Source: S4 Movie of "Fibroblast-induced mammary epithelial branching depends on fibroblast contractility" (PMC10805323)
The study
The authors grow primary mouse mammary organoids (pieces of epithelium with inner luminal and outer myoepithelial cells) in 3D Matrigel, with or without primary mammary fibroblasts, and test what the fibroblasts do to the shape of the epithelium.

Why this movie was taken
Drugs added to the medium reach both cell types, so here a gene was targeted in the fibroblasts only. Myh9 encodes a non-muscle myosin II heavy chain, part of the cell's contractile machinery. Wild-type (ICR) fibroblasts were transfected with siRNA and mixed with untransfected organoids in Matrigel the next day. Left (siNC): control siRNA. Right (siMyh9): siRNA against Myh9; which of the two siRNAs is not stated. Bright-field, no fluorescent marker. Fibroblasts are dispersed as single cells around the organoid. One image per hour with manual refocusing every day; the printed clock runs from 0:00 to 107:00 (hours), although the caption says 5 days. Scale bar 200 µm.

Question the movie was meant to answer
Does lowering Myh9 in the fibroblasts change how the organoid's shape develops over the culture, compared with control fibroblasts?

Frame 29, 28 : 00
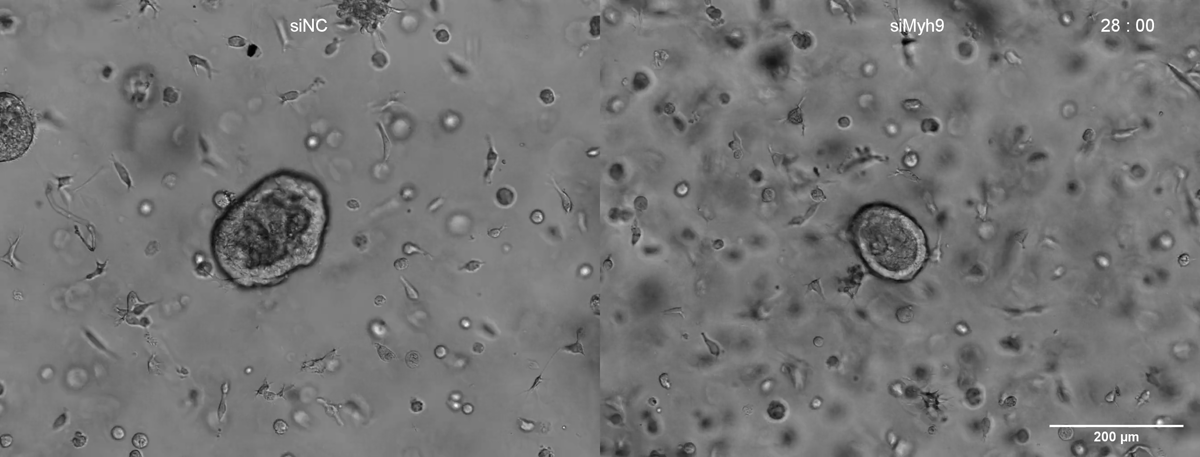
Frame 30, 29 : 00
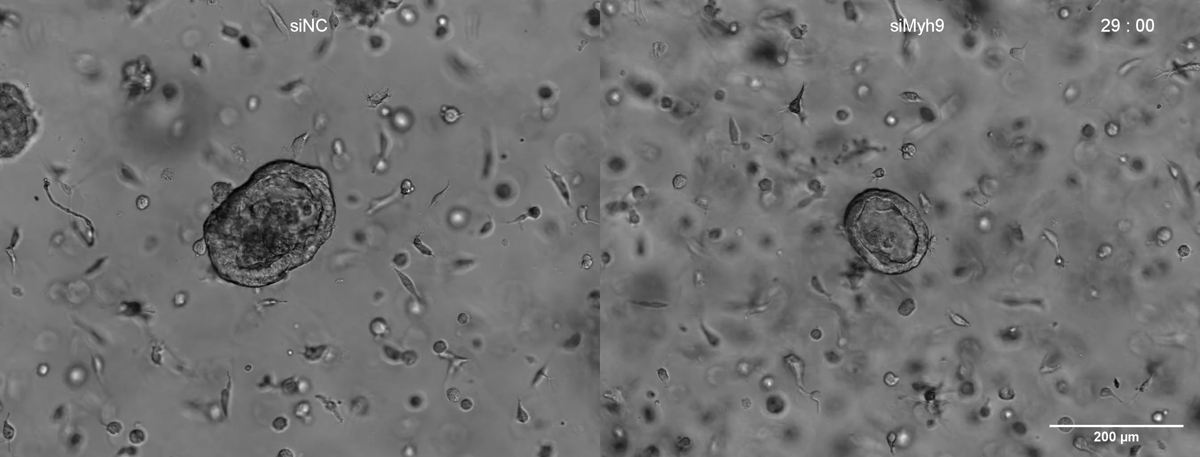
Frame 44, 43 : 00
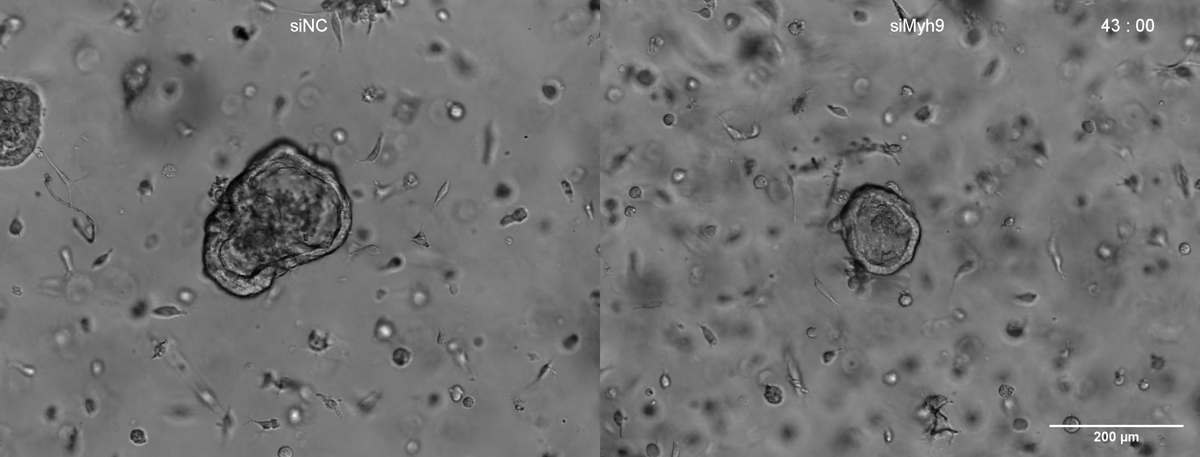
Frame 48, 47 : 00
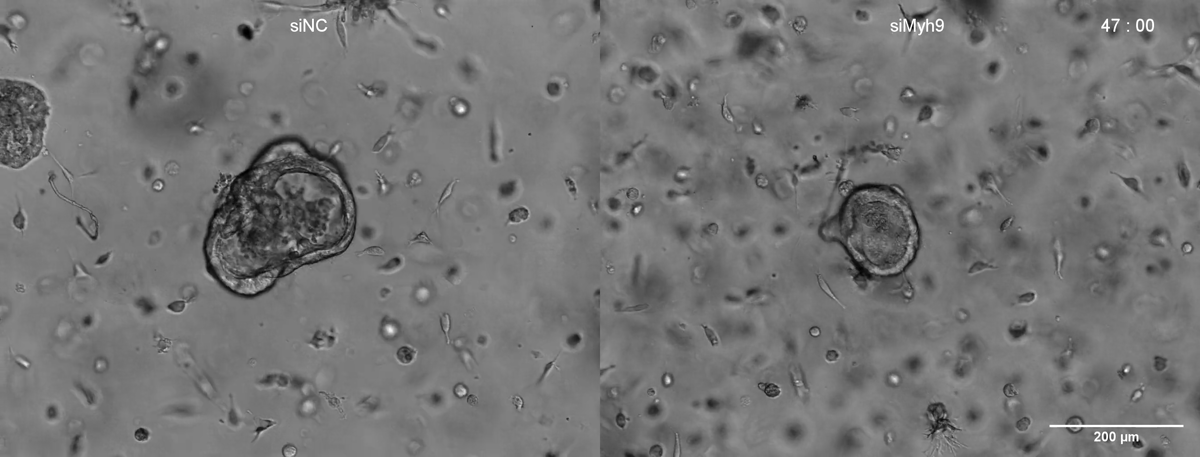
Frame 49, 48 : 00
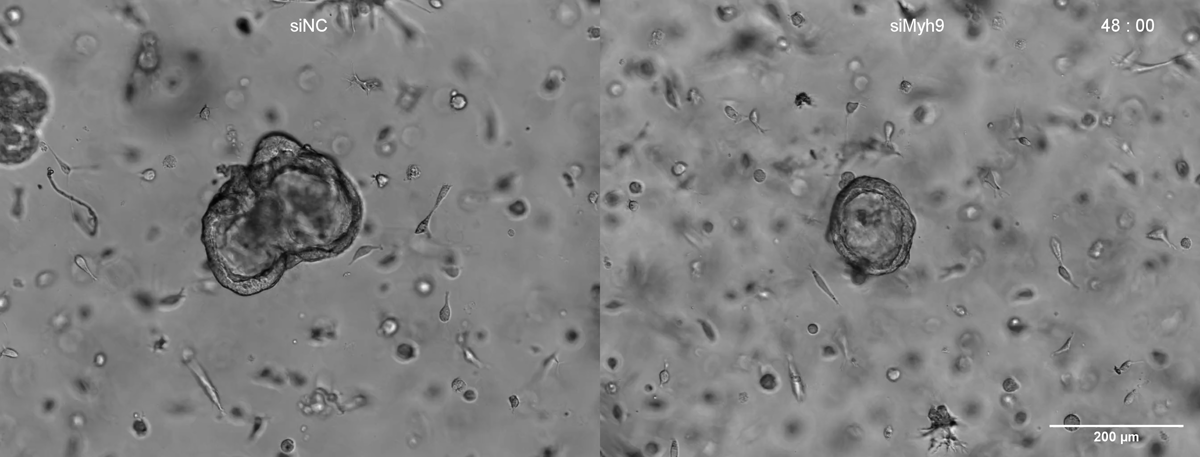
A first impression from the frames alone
The unbranched siMyh9 organoid travels roughly 100 µm, with spiky cells on its trailing side. Frames: the rounded organoid moves steadily toward the control-gel side between 28 and 107 h and shifts far less in outline than in position; the control organoid moves much less. From about 67 h spiky, probably fibroblast cells stay on the flank facing away from the direction of travel, and a tether persists above. Inference: whole-body translocation may come from epithelial motility, asymmetric gel yielding, or unbalanced pulling or pushing by knockdown fibroblasts. Force that is distributed differently could move the body instead of shaping it.

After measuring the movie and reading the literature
An unbranched mammary organoid moves through its gel
In one culture with Myh9-depleted fibroblasts, a round piece of mammary tissue shifted by about 95 micrometres relative to fixed marks in the gel over three days, but six fibroblast cultures compared across movies are too few to say whether the depletion caused it.

The tests that would establish a cause cannot be run here: no beads, no cell labels, no ablation, no size-matched control. What follows is one organoid's movement, measured.

The siMyh9 organoid does travel. The field jumps at each daily refocus, by up to 22 pixels, so raw positions mislead. After background correction its centre moves about 63 pixels, or 95 µm, from 28 to 106 h; roughly 49 of those pixels fall between refocusing steps. The leading edge advances 71 pixels and the trailing edge 57, so growth on one side is not enough. The control's centre shifts about 24 µm while it branches.

The gel does not move along as a whole. A sharp dot ahead stays within a few pixels for 77 hours until the organoid reaches it, and a blurred spot behind stays put. Two other blurred spots ahead did move late and may be cells. Local gel strain and movement in depth are unmeasured.

Two details need correcting. Travel is uneven: about 1.2, 0.7, near zero and 1.9 µm/h in successive days. And the trailing spiky cells are poor candidates for a pushing motor: movement began before they were seen, paused while their processes were longest, and was fastest as they shortened. An anchor giving way would fit as well. This is a single sequence judged by eye.

Does the knockdown cause it? Across the movies, 2 of 2 organoids with Myh9-depleted fibroblasts moved about 50 µm or more, against 1 of 4 with control or wild-type fibroblasts. The exception, in S2, moved about as fast as the siMyh9 organoid, so depletion is not required. A second control, Ad-GFP in S5, wandered about 49 µm and came back. The split favours a link but six organoids cannot show it, and the siMyh9 organoid began at under half its control's projected area. The one fibroblast-free organoid hardly moved late, but neither did the wild-type fibroblast organoid in the same movie.

In the parts read, the paper describes fibroblast motility and branching, not organoid displacement; S8 Fig could not be opened. The nearest known result is chick intestinal organoids moving through Matrigel, ten times faster and despite ROCK inhibition. This is a modest new case of a known kind. Beads and many size-matched gels, with and without fibroblasts, would settle the cause.

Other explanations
1. Stage drift, refocusing or bulk gel flow as the main cause: 0.05. About 49 px lie within uninterrupted intervals; dot ahead and spot behind stay put. Against this rejection: the marks are few, two others moved, z is unknown.
2. One-sided growth: 0.05. The trailing edge advances 57 px; side-to-side width is 87-96 px; the height measure is noisy.
3. Epithelium moves by itself: 0.35. Chick intestinal organoids do so. Against: little late movement in 1 of 1 fibroblast-free mammary organoid.
4. Trailing spiky cells push: 0.1. Movement preceded them, stalled while they were longest. An anchor that let go: 0.2. Both rest on one sequence judged by eye.
5. Knockdown turns shaping force into moving force: 0.2. For: 2 of 2 depleted organoids moved 50 µm or more, against 1 of 4 controls. Against: S2, the Ad-GFP excursion, n.
6. Small size and compact shape: about 0.3, can add to any of the above. The siMyh9 organoid starts at under half the control's projected area (about 4,240 against 8,980 px), and branching controls may be held in place. Not separable from knockdown.

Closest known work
PMC6514079 (opened in passages), the nearest: chick intestinal organoids move through Matrigel, about one in ten, 10-20 µm/h, with a few myofibroblasts; ROCK inhibition does not abolish it. Same: a whole epithelial organoid moves through Matrigel. Differs: gut, about ten times faster, inhibitor reaches all cells. Left as new: a slow displacement of one mammary organoid in fibroblast co-culture, measured against gel marks.
PMC10903482 (opened in passages): cell migration and rotation inside human mammary organoids in collagen; no whole-body movement in the passages read; it argues that Matrigel lacks the plasticity for such interplay.
PMC5640679 (abstract only): cancer-associated fibroblasts pull and soften basement membrane during invasion.
PMC12859480 (abstract only): treats organoid displacement as a nuisance to be corrected.
Searches found no report of mammary organoids displaced by fibroblasts; openly licensed titles and abstracts only.

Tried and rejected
A first segmentation merged neighbouring cells, replaced (still wrong at frame 11 and off at 61-67). A backwards template track of the sharp dot lost it, replaced by a local-minimum track. Automatic trailing-spike fraction: too noisy. Local gel strain from patches: mixes cells and gel. S1 FGF2 panel: about 16 px in frames 64-96 with strong branching, earlier frames not linkable. S2 red centroid shifts 125 px, about 83 µm, but the mask grows on one side, so only the by-eye cyst centre is used. My earlier draft said displacement was probably independent of knockdown; the count over all panels, including the nearly still S1 fibroblast organoid, does not support saying so.

